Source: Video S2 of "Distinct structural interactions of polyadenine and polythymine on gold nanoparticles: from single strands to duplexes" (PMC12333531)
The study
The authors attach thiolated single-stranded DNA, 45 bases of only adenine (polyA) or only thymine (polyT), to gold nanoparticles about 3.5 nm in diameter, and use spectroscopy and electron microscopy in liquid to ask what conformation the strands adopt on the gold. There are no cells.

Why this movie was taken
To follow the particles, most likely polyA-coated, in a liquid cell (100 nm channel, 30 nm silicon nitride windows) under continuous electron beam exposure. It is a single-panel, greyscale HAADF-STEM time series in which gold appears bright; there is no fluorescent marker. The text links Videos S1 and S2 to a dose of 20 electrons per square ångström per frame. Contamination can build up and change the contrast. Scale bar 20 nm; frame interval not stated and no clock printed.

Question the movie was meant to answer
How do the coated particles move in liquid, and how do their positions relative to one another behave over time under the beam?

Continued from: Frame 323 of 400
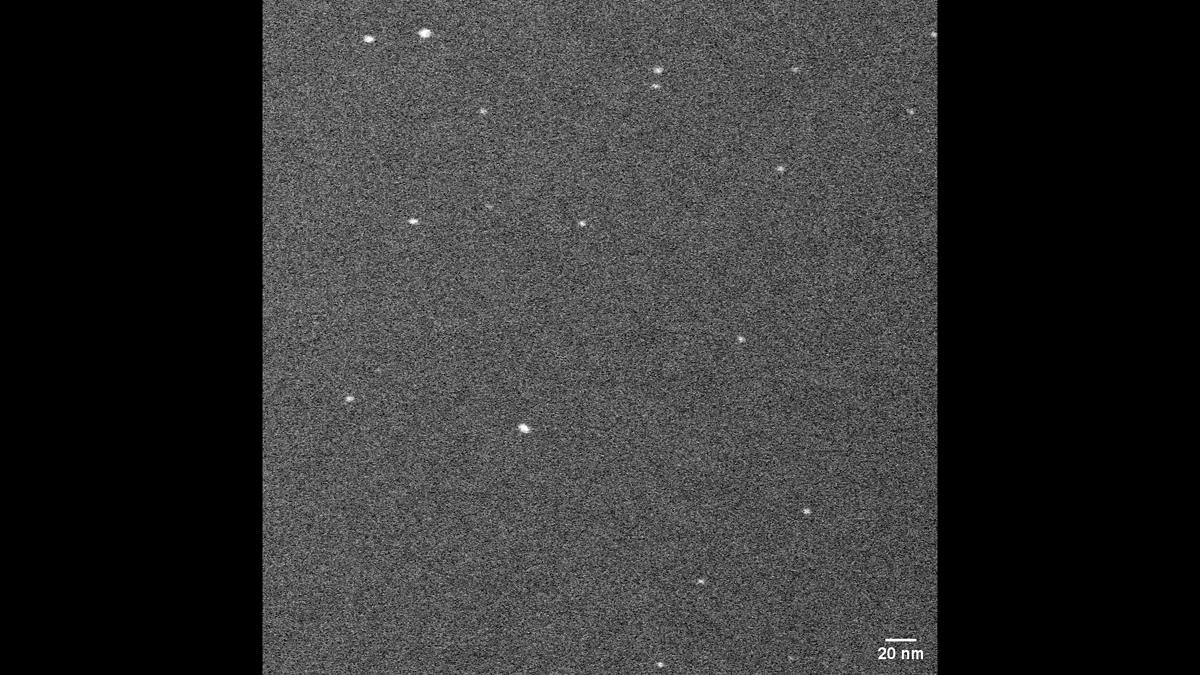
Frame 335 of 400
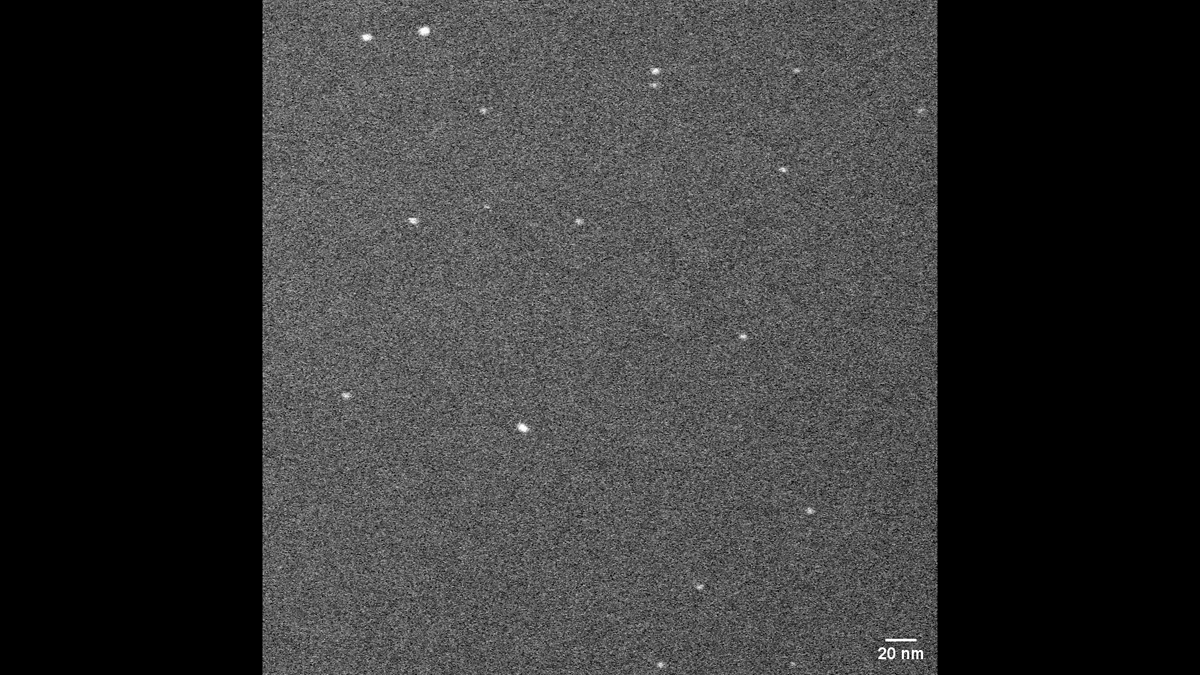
The cores now spread slightly apart, the reverse of the earlier convergence. Left-hand cores creep up to about 3 nm further left, while right-hand ones move 1–2 nm right, or about 6 nm for the core nearest the right edge. Another core at that edge leaves the view. Near the bottom, two cores sink about 4 nm, but a third hardly moves. The diffuse scattering between the cores keeps rising as they spread, so a changing liquid layer, window or contamination film probably accompanies the drift. Flow, charging or window relaxation acting on unequally stuck particles would fit; a small scan distortion could contribute.

The wider pair does not spread with the field. Its cores move about 2 nm left together and their spacing eases from about 10 to 9 nm, equal to its earlier momentary minimum. A field-wide stretch of under 1% would be far too small to detect over so short a distance, so this is at most weak evidence of coupling through overlapping DNA shells or a shared anchorage.

The joined pair stays a single oblique body and moves only about 1 nm, with no gap reopening.

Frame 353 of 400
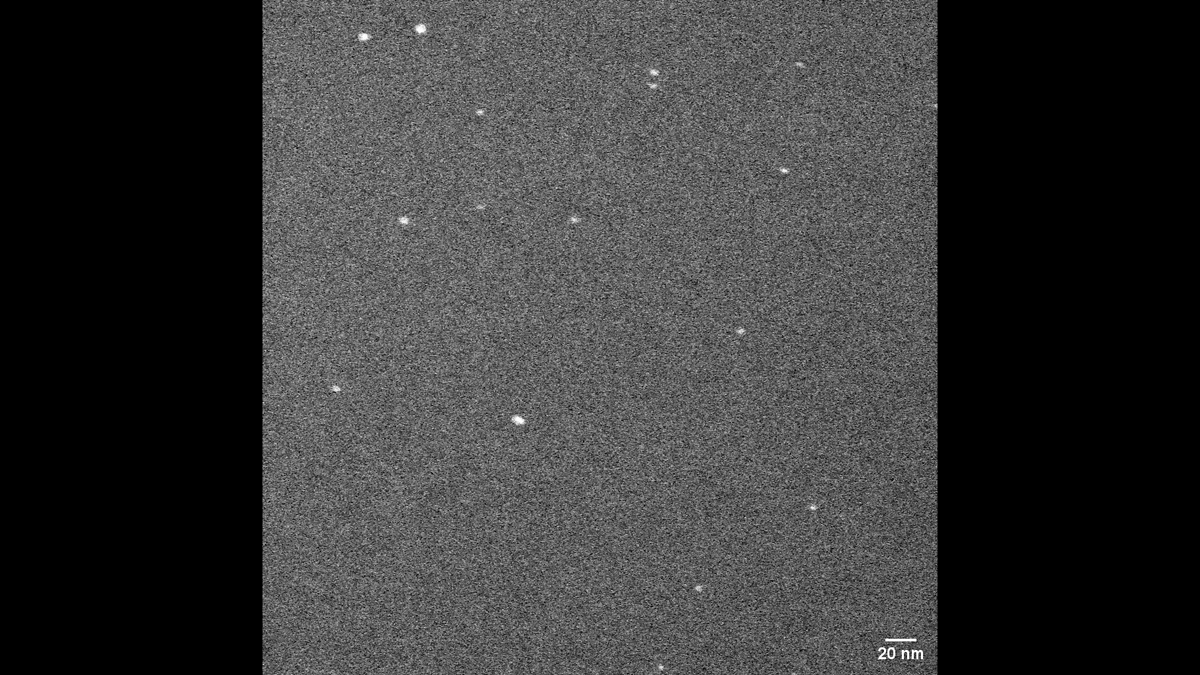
The cores keep spreading under the beam, now mainly sideways. Left-hand cores at mid-height creep 4–6 nm left, whereas the two bright upper-left cores move only about 1 nm, and the core nearest the right edge travels about 10 nm and reaches the border. Mid-height cores rise up to about 5 nm, whereas most lower ones stay put and one sinks out of view. Diffuse scattering between the cores continues to rise, so the liquid, windows or contamination is probably still changing. Such uneven spreading fits changing flow, charging or window deformation acting on unequally stuck particles.

The wider pair barely moves and keeps its 9 nm spacing, perhaps held by overlapping DNA shells or a shared sticky patch. The stretch across the field is again too small to widen it measurably, so its steadiness is only weak evidence of coupling.

The joined pair slides about 6 nm up and left, so it is not fixed in place. It flattens briefly around frames 341–344, then returns to oblique without a gap, so it still rocks as one unit.

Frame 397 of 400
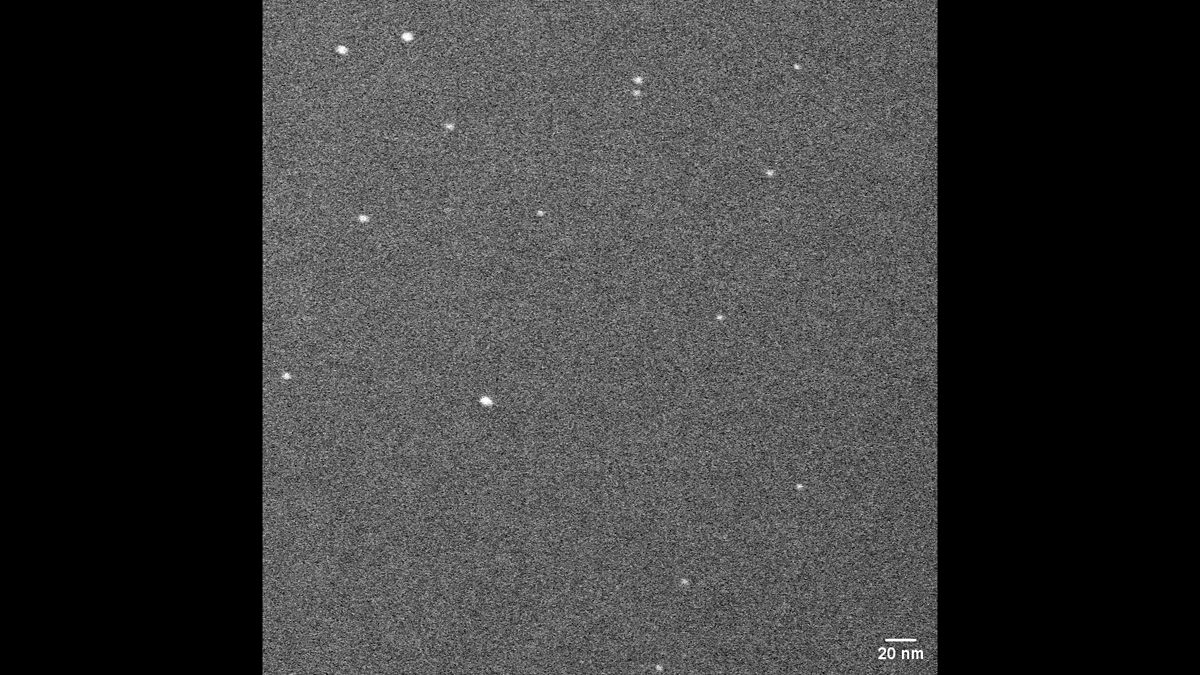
The cores now drift mostly leftward under a stronger shared influence that stretches the field sideways while squeezing it vertically. Left-hand cores at mid-height travel about 21–32 nm, the two bright upper-left ones about 9 and 16 nm, and most right-hand ones about 9–17 nm, mainly after frame 368. Upper cores descend 5–9 nm, while several lower ones rise 8–14 nm. Uneven flow, charging or window deformation fits this shear, with scan distortion possible. The lowest core hardly moves, so adhesion still differs.

The joined pair travels about 25 nm as one unit, flattening near frame 375 and turning oblique again. This favours a durable link over a shared local anchor, although direct gold contact and a thin DNA remnant remain indistinguishable.

The wider pair moves about 11 nm together, keeping its spacing at 8–9 nm. Overlapping DNA shells may couple it, but shared drift could preserve so short a distance. The bright upper-left cores reopen from 37 to 43 nm, so their earlier approach was not capture. Late in the movie, most cores remain dispersed rather than aggregating.

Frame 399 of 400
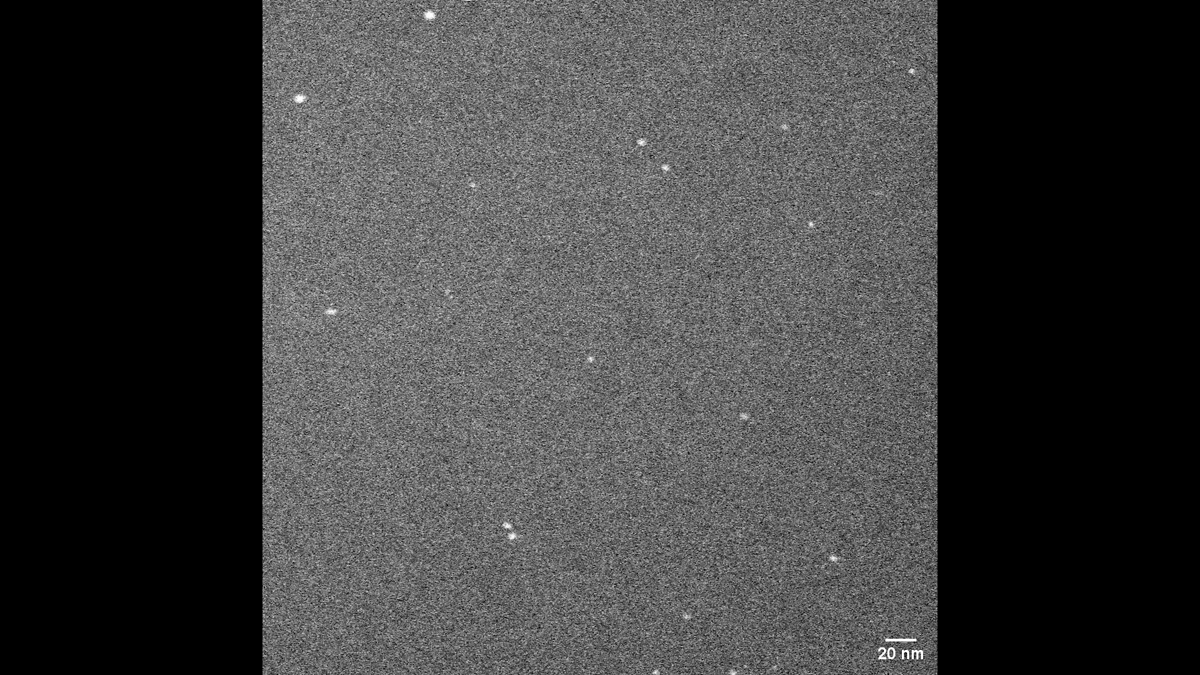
The joined pair has not come apart here: the recording almost certainly jumps back to its beginning. Within two frames, after hundreds of frames of slow creep, the close pair reappears as two cores about 7.8 nm apart, the wider pair reopens from 8–9 to about 23 nm, and cores across the field shift by tens of nanometres. The layout lies one small step behind that of the first frame, as if it came just before it, so this is no evidence of dissociation, a burst of flow or recovered DNA shells.

The return does give a before-and-after comparison. The wider pair's spacing fell by about 60%, yet its neighbours 80–110 nm away kept their distance or moved off, and the close pair merged while most of its neighbours changed distance by under 15%. That makes local coupling, perhaps through bridging, collapsed or beam-damaged strands, a reasonable reading. It is not proof: the two brightest upper-left cores closed by about as much, from 100 to 43 nm, although they started far beyond the usual reach of their shells and never paired. Uneven local drift alone can therefore bring cores together, and depth changes could also contribute.

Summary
Gold cores, probably carrying polyA strands, creep in a thin liquid layer under the electron beam, most likely stuck to or dragging along a window. Their DNA is invisible, so the core spacings are the only evidence about the shell. The close pair holds about 7–9 nm until about frame 67, merges briefly at frames 77–79, stays near 4–6 nm to frame 103, and reopens to 7–9 nm by frames 118–135. It then joins by frame 143 and stays joined to frame 397, tumbling and sliding as one unit. This fits DNA shells that first separate and link the cores, then collapse or are damaged, though projection could hide depth. The wider pair falls from 22 to about 14 nm by frame 57, fluctuates between about 9 and 17 nm, then stays near 8–9 nm from frame 335 to 397. Field-wide drift converges until about frame 185, later reverses and finally shears, probably through beam-driven flow or charging. Frame 399 almost certainly returns to the start of the recording; the pair does not dissociate.

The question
The movie answers it partly. Particles creep unevenly rather than diffuse freely, with shared drift modified by local adhesion (frames 1, 57, 235, 397). Two neighbouring pairs draw together: one joins lastingly (frames 143–397), and the other narrows from about 22 to 8–9 nm, with reversals (frames 1–397). Most other cores stay dispersed, so there is no general aggregation.

The companion movies help. Video S1 shows the same field shortly before: there the close pair narrows from about 18 to 7–8 nm while much of the field around it stretches, which favours local attraction, and the wider pair stays near 20–24 nm. Against this, the bright upper-left cores here close from 100 to about 36 nm, too far apart for ordinary shell contact, so uneven drift alone can also bring cores together. In the other companion movie, probably Video S3 with polyT, two cores narrow from about 25 to 8 nm and then hover at 8–12 nm without joining. Pairing is therefore not shown to be special to polyA, and one pair per coating cannot show that the lasting junction is. DNA conformation, particle depth and beam damage remain unresolved.

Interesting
1. The close pair merges or nearly touches, then reopens (frames 77–135). Flexible shells may compress and recover, the pair may tip out of plane, or the beam may drive it, as citrate-coated gold pairs can attract and then repel under electrons (PMC11656691). The spacing change is clear, but the cause is uncertain; tilt-series or stereo imaging, and strands of different lengths, would test it.

2. The joined pair remains elongated, about 8–9 by 5 nm, and regains that shape after looking round (frames 177–397). Residual DNA or other surface ligands may slow gold coalescence. Persistence is fairly certain, the mechanism is not; atomic-resolution imaging of the neck and bare-gold controls would help.

3. Approach does not guarantee capture: the bright upper-left cores first part to about 119 nm, approach to about 36 nm, then part to 43 nm, while the wider pair stays at 8–9 nm during the last drift (frames 335–397). Attraction may need shell overlap. I am only weakly confident with so few pairs; many tracked pairs, with local drift subtracted and dose and salt varied, would test this.

4. Diffuse scattering between the cores falls by about a quarter to frame 283, then rises from about frame 305 to 365, as convergence gives way to spreading. The gold signal does not follow it, so a change in the liquid layer, windows or contamination may accompany the drift. The timing match is clear, the cause is not; measuring liquid thickness during imaging would test it.

